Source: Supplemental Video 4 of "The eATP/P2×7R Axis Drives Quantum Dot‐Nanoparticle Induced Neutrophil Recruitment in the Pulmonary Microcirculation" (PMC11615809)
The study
The authors inject quantum dots with two surface coatings (PEG-amine or carboxyl) into the blood of anaesthetised, ventilated mice (female C57BL/6N) and image the lung surface through a suction window by intravital fluorescence microscopy, following neutrophils and blood flow.

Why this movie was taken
It most likely illustrates the blood flow measurement made after 1 h of imaging. Fluorescent melamine resin beads (about 0.94 µm, far-red) are injected intravenously as flow tracers, imaged about every 0.185 s and tracked manually. This match rests on the frame interval and the supplement's video list, whose numbering is shifted by one. Single greyscale panel; the channel and the treatment of this mouse are not stated. The list mentions coloured track lines, but none are seen in the first and last frames. In this study's lung images, autofluorescence outlines alveoli and vessels; not every bright spot need be a bead. The clock (h:min:s) runs from 01:00:00 to 01:00:36; scale bar 50 µm.

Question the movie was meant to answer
How do tracer particles move through the lung microvessels, in which directions and how fast?

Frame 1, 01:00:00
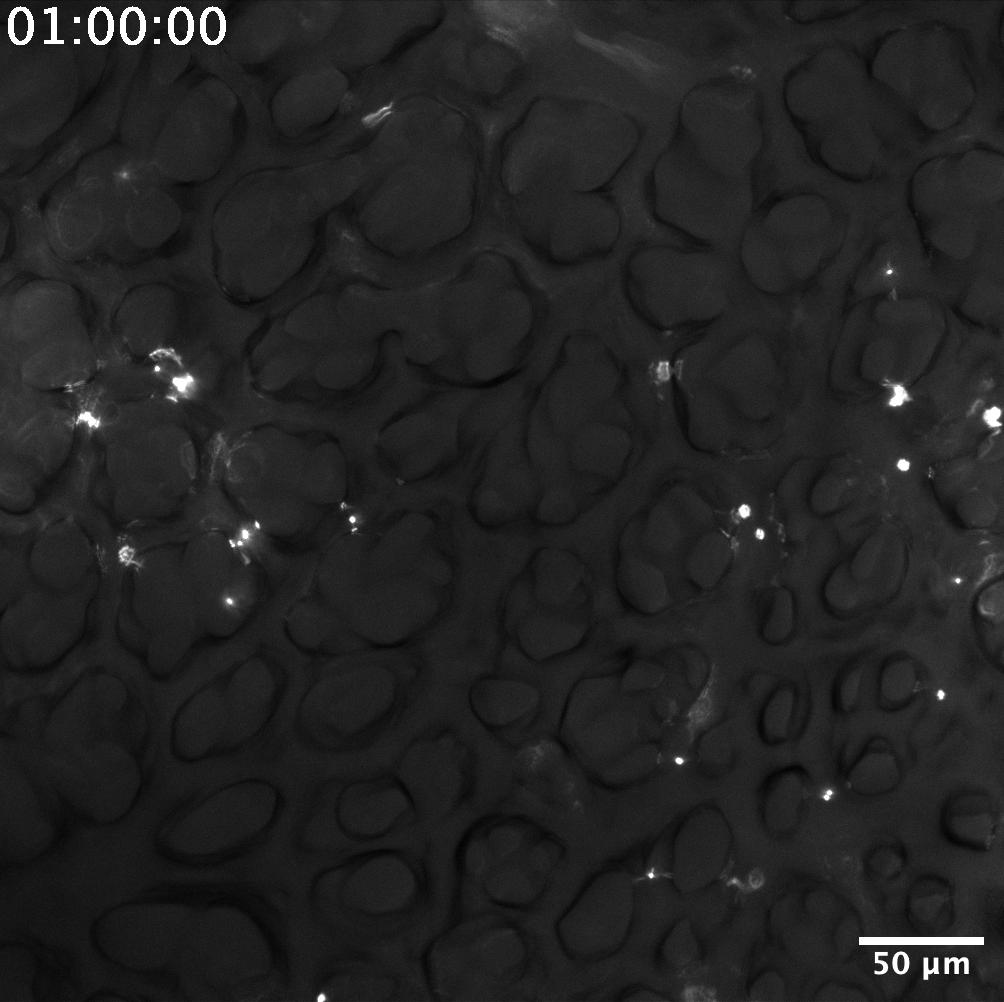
The scene is the surface of a living mouse lung, where air-filled alveoli are packed between thin walls carrying a dense capillary mesh. Here the alveoli appear as rounded, often lobed profiles, mostly about 20-60 µm across, outlined by weak tissue autofluorescence. From other work, blood leaves small arterioles, spreads through many short, interconnected capillary segments around each alveolus and drains into venules. Lung capillaries average about 7.5 µm across and neutrophils 9-15 µm (PMC12077900), so neutrophils must deform to pass and often pause, while a bead of about 0.94 µm should pass unless it sticks or meets a blockage. The injected beads therefore probe plasma flow: their paths give direction, and their displacement every 0.185 s gives speed.

One hour into imaging, the alveoli look open and expanded. Compact bright points lie mostly in the walls and junctions between them, as expected for beads in septal vessels, though a few overlie air spaces, perhaps in capillaries of the overlying or underlying wall. Larger irregular clumps and lacy, roughly cell-sized structures are too big for single beads in focus; they may be bead aggregates, defocused beads, cells holding labelled material, or autofluorescent cells or matrix. A single frame cannot separate circulating from arrested particles, so flow speed and direction remain open.

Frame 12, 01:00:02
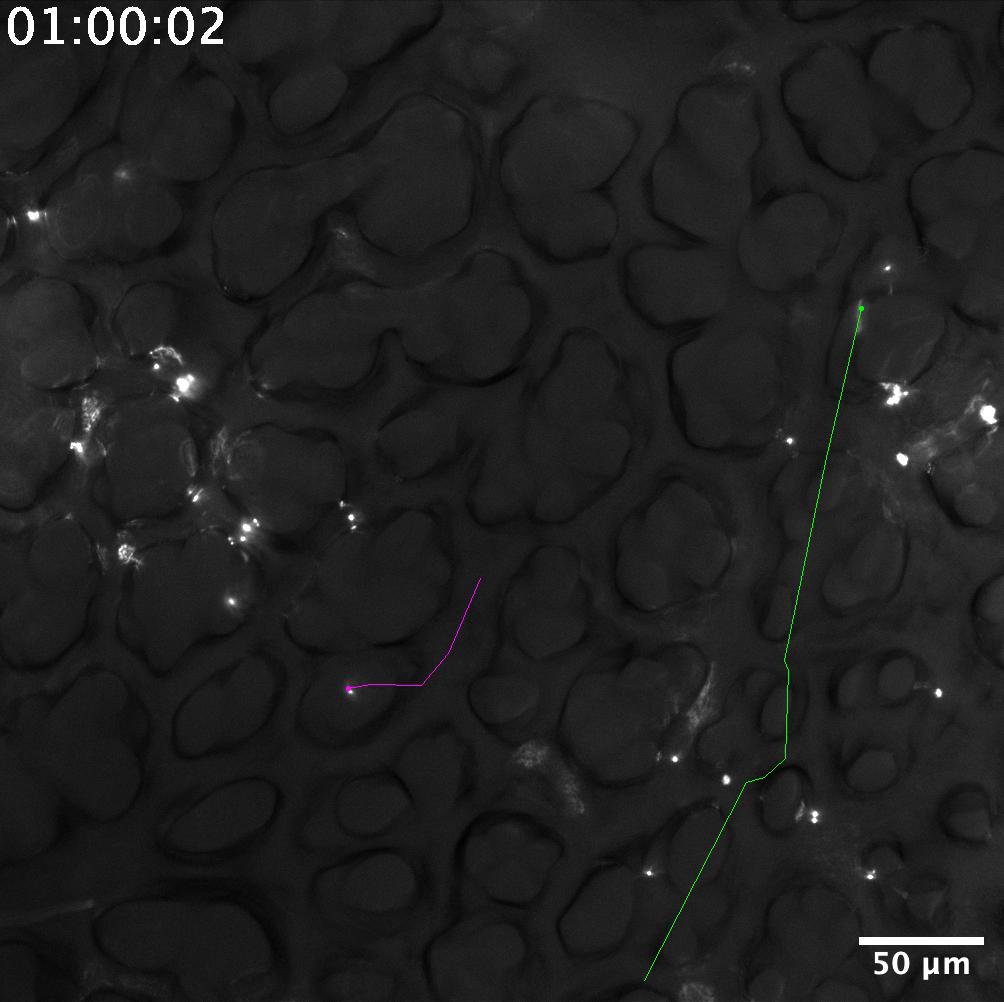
Blood is carrying tracers through an uneven network: some beads race while others stand still. One tracked bead covers roughly 290 µm in about 1.3 s. It starts at about 480 µm/s, slows to 40-60 µm/s as it bends between small alveoli, nearly halts once more, then runs on at about 450 and 330 µm/s. These are minimum speeds, since the track joins positions with straight lines. Another bead ran the same way through much of this corridor just before, suggesting a shared stream. A third heads roughly the opposite way, at about 175 and then 50-110 µm/s, so neighbouring territories drain in different directions.

Many bright points do not move, whereas a pair beside one alveolus leaves and another bead arrives in the corridor and stays. Beads therefore arrest and release, perhaps at narrow segments, adhesive surfaces or stalled cells.

At least some lacy, cell-sized shapes are probably defocused beads, because the third bead first appears lacy, then compact. It ends over an air space, supporting capillaries crossing the alveolar face.

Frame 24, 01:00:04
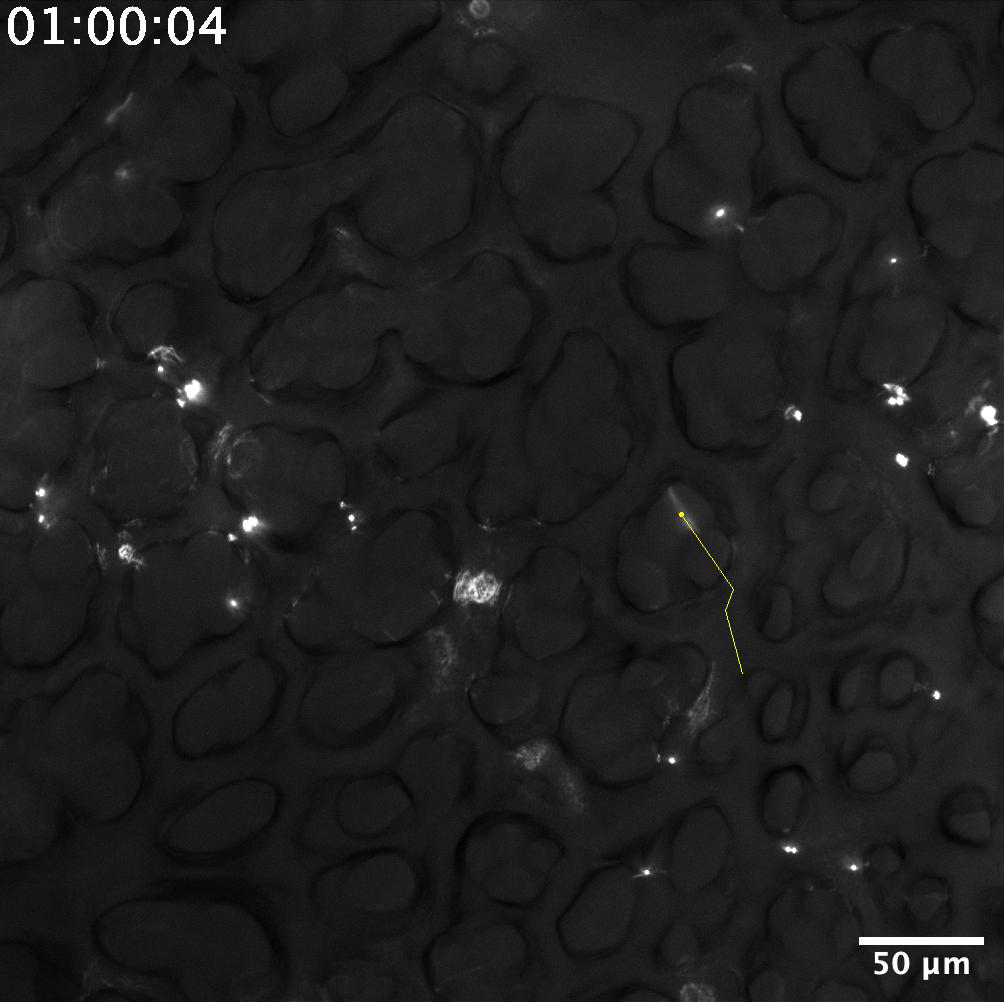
Flow speed depends strongly on the local path. The bead that travelled at about 100 µm/s across the alveolar face did not lodge there: it left, and its last tracked step reached roughly 500 µm/s, probably on joining a wider or less resistant vessel. A new bead follows the corridor used by the earlier fast bead in the same direction, slowing from about 340 to 130 µm/s over roughly 195 µm, so this is a persistent preferred route. Another starts about 15 µm from this corridor but diverges across a neighbouring alveolus, varying between about 50 and 200 µm/s, perhaps after taking a side branch.

Other beads creep. One pair between alveoli appears to advance about 20 µm in 2 s, and others shift 8-16 µm and then stop, whereas several clusters stay put. Drag from the vessel wall or a slow-moving blood cell could explain this creep. A lacy signal now fills the site where the alveolus-crossing bead first appeared lacy, suggesting repeated entry there from another depth.

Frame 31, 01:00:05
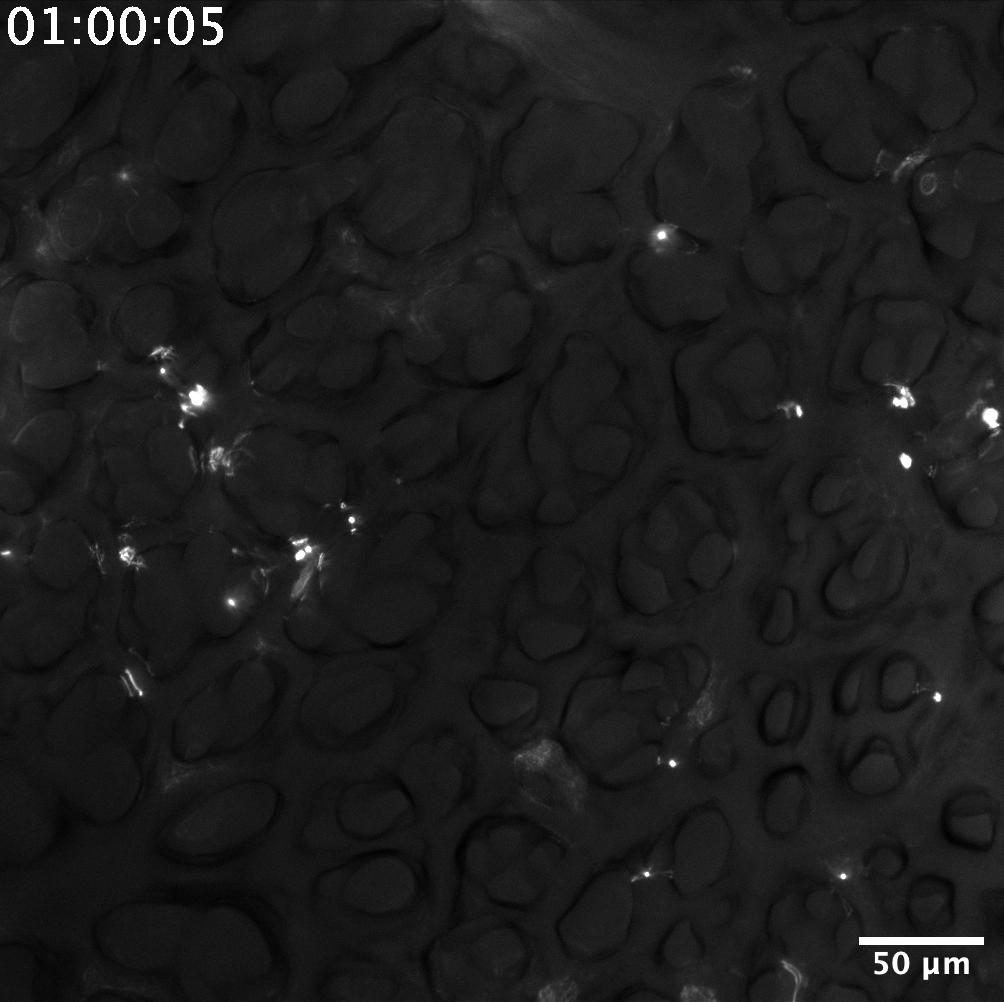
Flow now restarts in places where beads had been stalled. A bead cluster between two alveoli barely shifts at first, then moves about 13 µm in one 0.185 s step (about 70 µm/s) and slows again. Its points stay together, so they may be one aggregate or ride on a single cell. Another bead sweeps past the cluster in the same few frames, so a local pulse of flow may have pushed it. At nearly the same moment a distant bead hops about 14 µm, and two others leave their sites in different directions, while neighbouring beads shift only 1-2 µm. This is therefore transport rather than tissue motion. The near-synchrony could be a wider pressure change or chance. Breathing alone does not mark this moment: partitions inside the alveoli strengthen and weaken in alternate frames throughout, a cycle of about 0.37 s (roughly 160 per minute) that moves the tissue by less than 1 µm.

Meanwhile the tracked alveolus-crossing bead surged to about 460 µm/s, then turned and slowed to about 110 µm/s before disappearing, perhaps into a deeper segment. The bright lacy signal has gone too. A compact spot emerged beside its fainter neighbour and drifted at about 60 µm/s over an alveolus, strengthening the defocused-bead reading.

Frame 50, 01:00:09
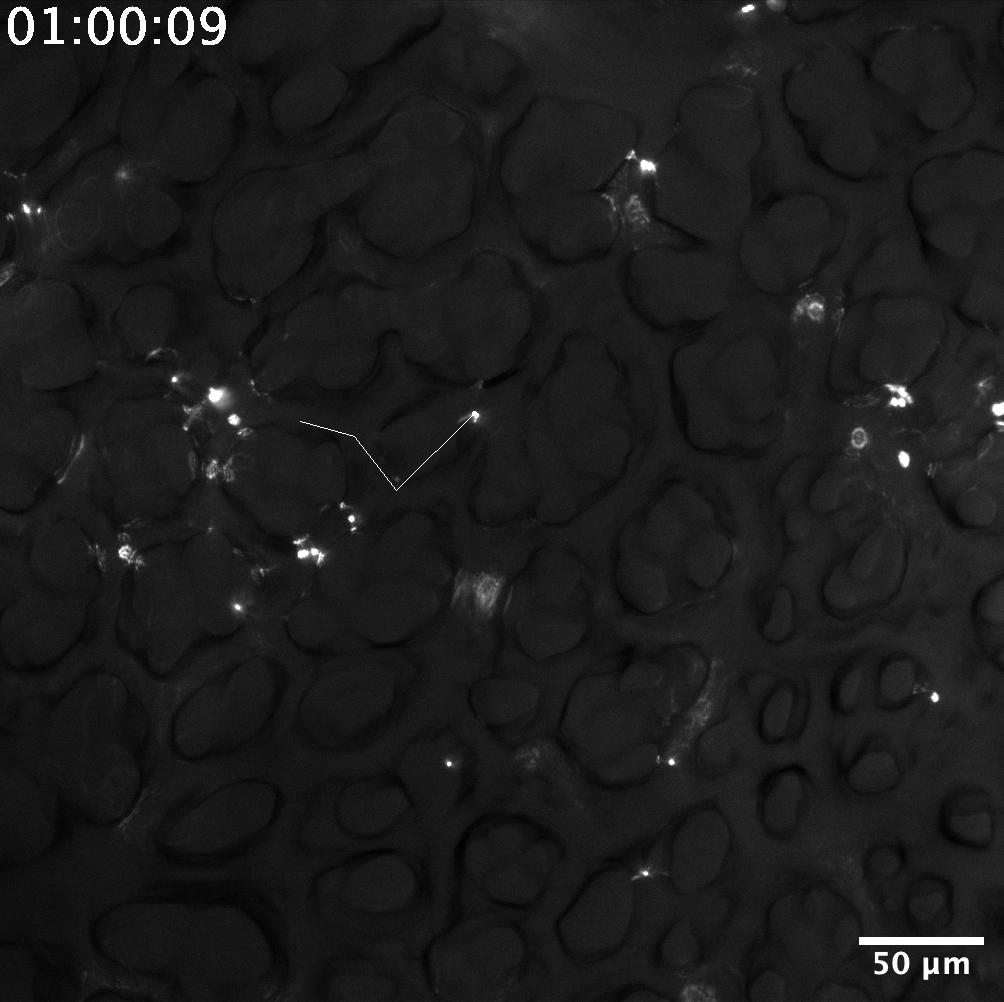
Plasma is carrying tracers along slow and fast routes at the same time. A bead that began beside an alveolus seems to follow the septa around its neighbours, covering about 105 µm at a fairly steady 30-45 µm/s, then nearly halts and turns lacy. Ahead of it, another bead moved about 28 µm along the same wall and stopped within 20 µm of that place. This is probably a shared slow branch with a narrowing, stalled cell or adhesive patch, although the lacy bead may be moving deeper.

The newly tracked bead instead goes from about 120 to 150 and then 240 µm/s, turning nearly a right angle at an apparent branch point.

A dense cluster opens into two bright points about 12 µm apart, one creeping at roughly 8 µm/s, so it is not a single rigid aggregate. Several other beads stay within 1-2 µm of their sites, so arrest persists beside perfused segments.

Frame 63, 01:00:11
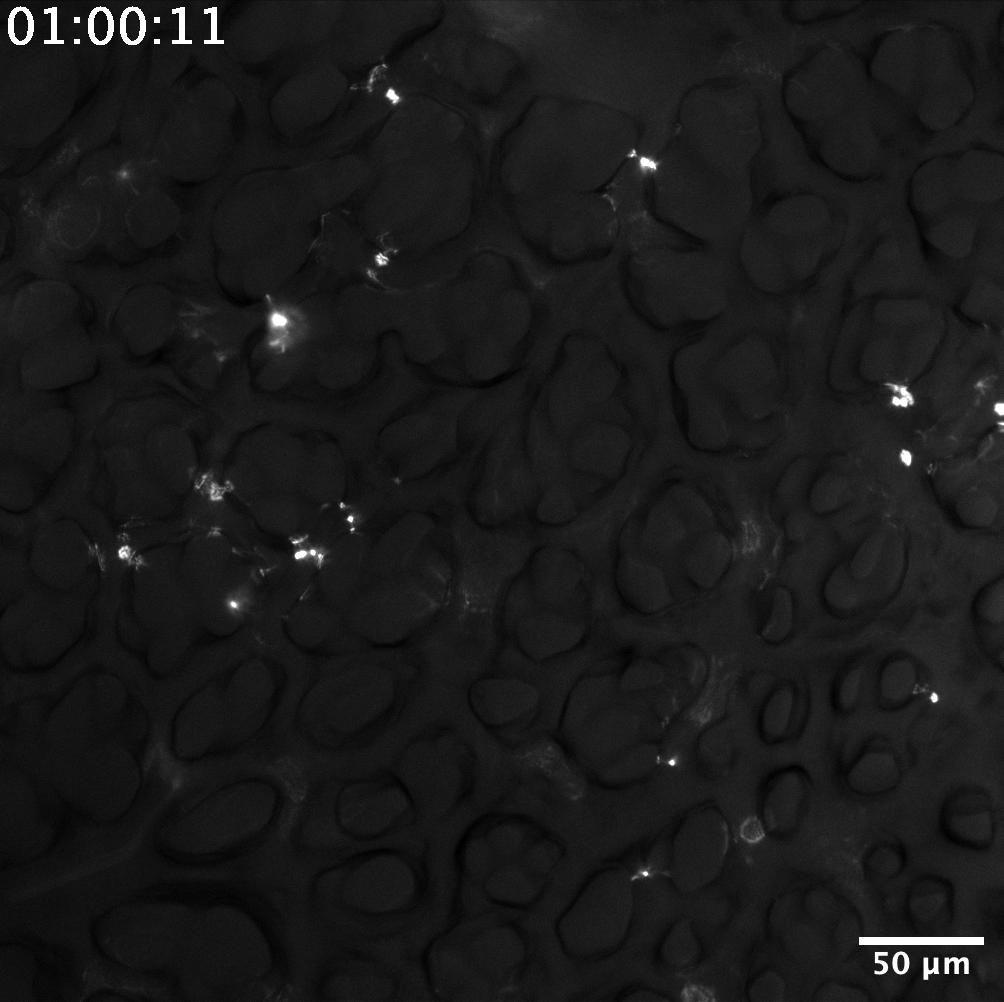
The slow bead cluster is now moving through the septal network rather than sitting in it. Its brightest, haloed point covers about 39 µm in roughly 2.4 s, passing from one wall junction to the next around a neighbouring alveolus. At about 16 µm/s on average, it goes far slower than the tracked beads, so probably it is rubbing along the vessel wall or riding with a slow blood cell. A fainter point follows it. Its former close companion has gone, and soon afterwards a bead appears farther along, slowing from about 23 µm/s; it may be the same one.

Just below, a lacy bead group creeps about 7 µm the opposite way, so adjacent segments probably drain differently.

Arrest is reversible elsewhere too: one isolated bead, still for several frames, leaves, while a newcomer lodges between alveoli for over 1 s. Many others stay within 1-2 µm.

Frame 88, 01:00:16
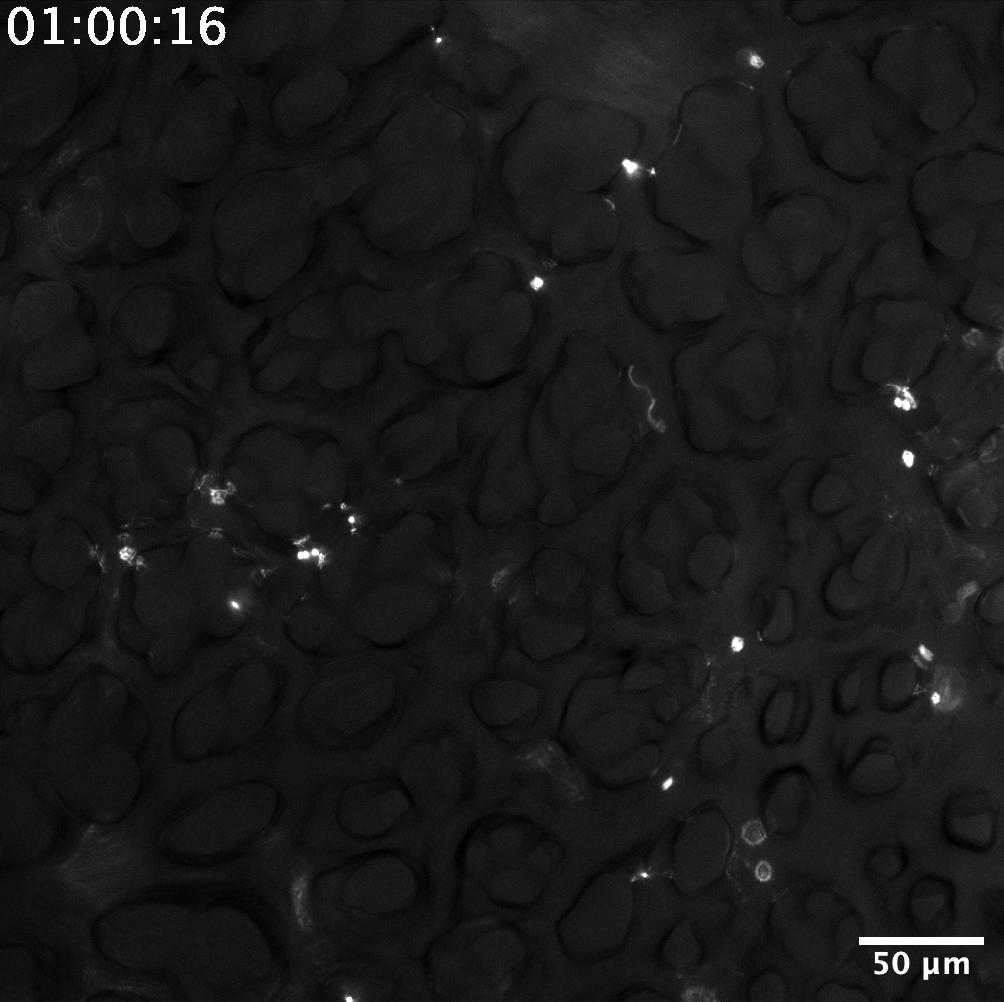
The slow bead cluster is being shared out among branches of the capillary network. Its brightest, haloed point speeds up from about 16 to roughly 40 µm/s, covers around 90 µm along the septa, then brakes at the next wall junction. The halo leaves, and a smaller bright point stays lodged there. The bead group ahead appears to turn into a side branch and slow down, and a third point seems to leave in another direction. This separation weakens the idea that one cell carries them all.

Faster flow runs alongside. A tracked bead takes the corridor that earlier fast beads used, in the same direction. It enters at about 260 µm/s, nearly stands still for about 0.4 s, then recovers step by step to about 265 µm/s, so even this preferred route is briefly held up, perhaps by a blood cell ahead. Thin streaks present in single frames are probably beads moving during the exposure; one about 95 µm long along alveolar margins implies at least 500 µm/s, and more if the exposure was shorter than the frame interval.

Elsewhere a long-arrested bead releases and creeps away at 20, then 10 µm/s, while a newcomer lodges in a wall. Several clusters stay put, so stalled sites persist beside brisk plasma flow.

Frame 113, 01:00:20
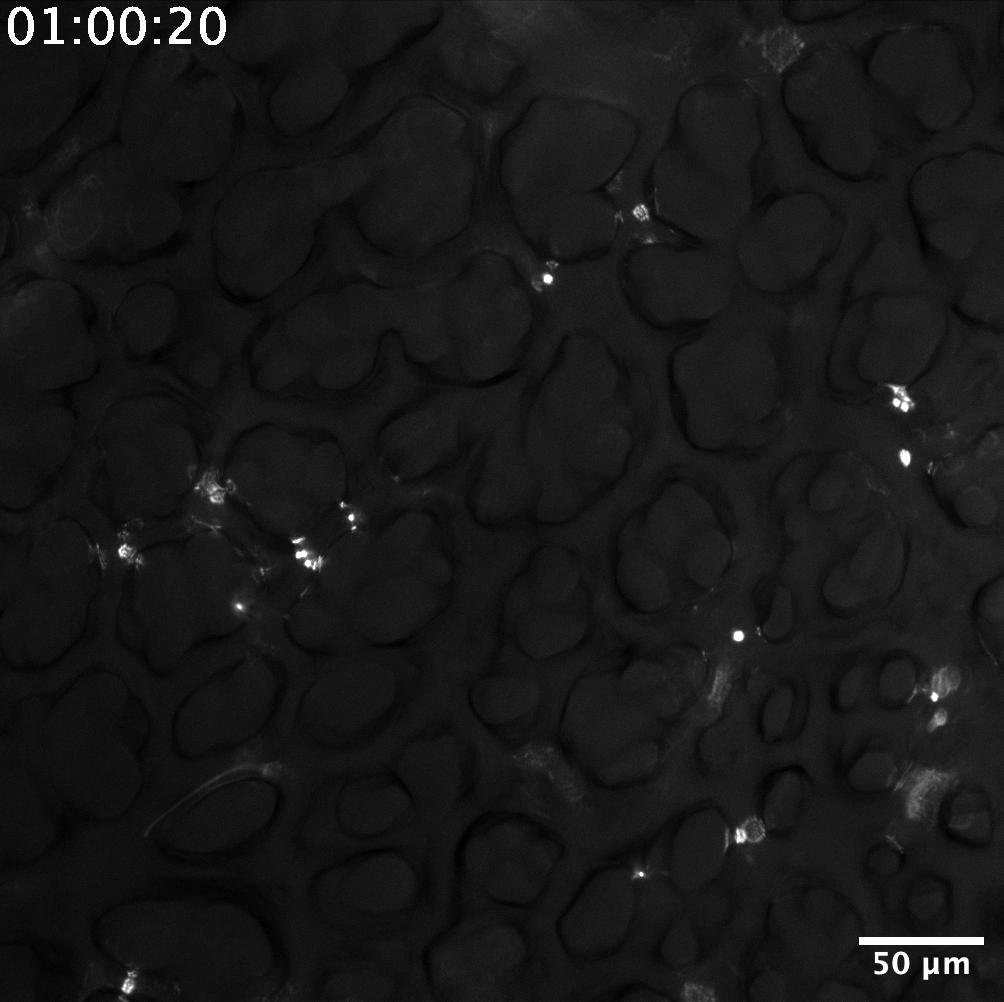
Plasma flow in the septal network is changing step by step along a single path. The newly tracked bead covers about 160 µm in five steps, at roughly 250, 85, 330, 125 and 75 µm/s. It turns sharply between alveoli to join the corridor of the earlier fast beads from the side, then bends off at its far end. A feeding side branch fits this entry. The speed swings probably reflect vessel calibre and branch points, although movement in depth would hide part of the speed. Single-exposure streaks of about 60-80 µm hug alveolar margins elsewhere, implying at least 330-420 µm/s. One streak at the start is wavy, as expected for a bead winding through short capillary segments.

The bright point that the slow cluster left at a wall junction stays lodged. At another junction, a point held there for over 10 s is released at about 01:00:18. A second bead appears just beyond it and drifts in over about 1 s, partly lacy, and a bead then stops about 25 µm from the vacated site. One occupant is thus soon followed by another in this stretch.

Another bead creeps about 24 µm at only 12 µm/s, and one newly lodged bead holds its site for over 1 s. The large clusters barely shift, so arrest and brisk flow still coexist.

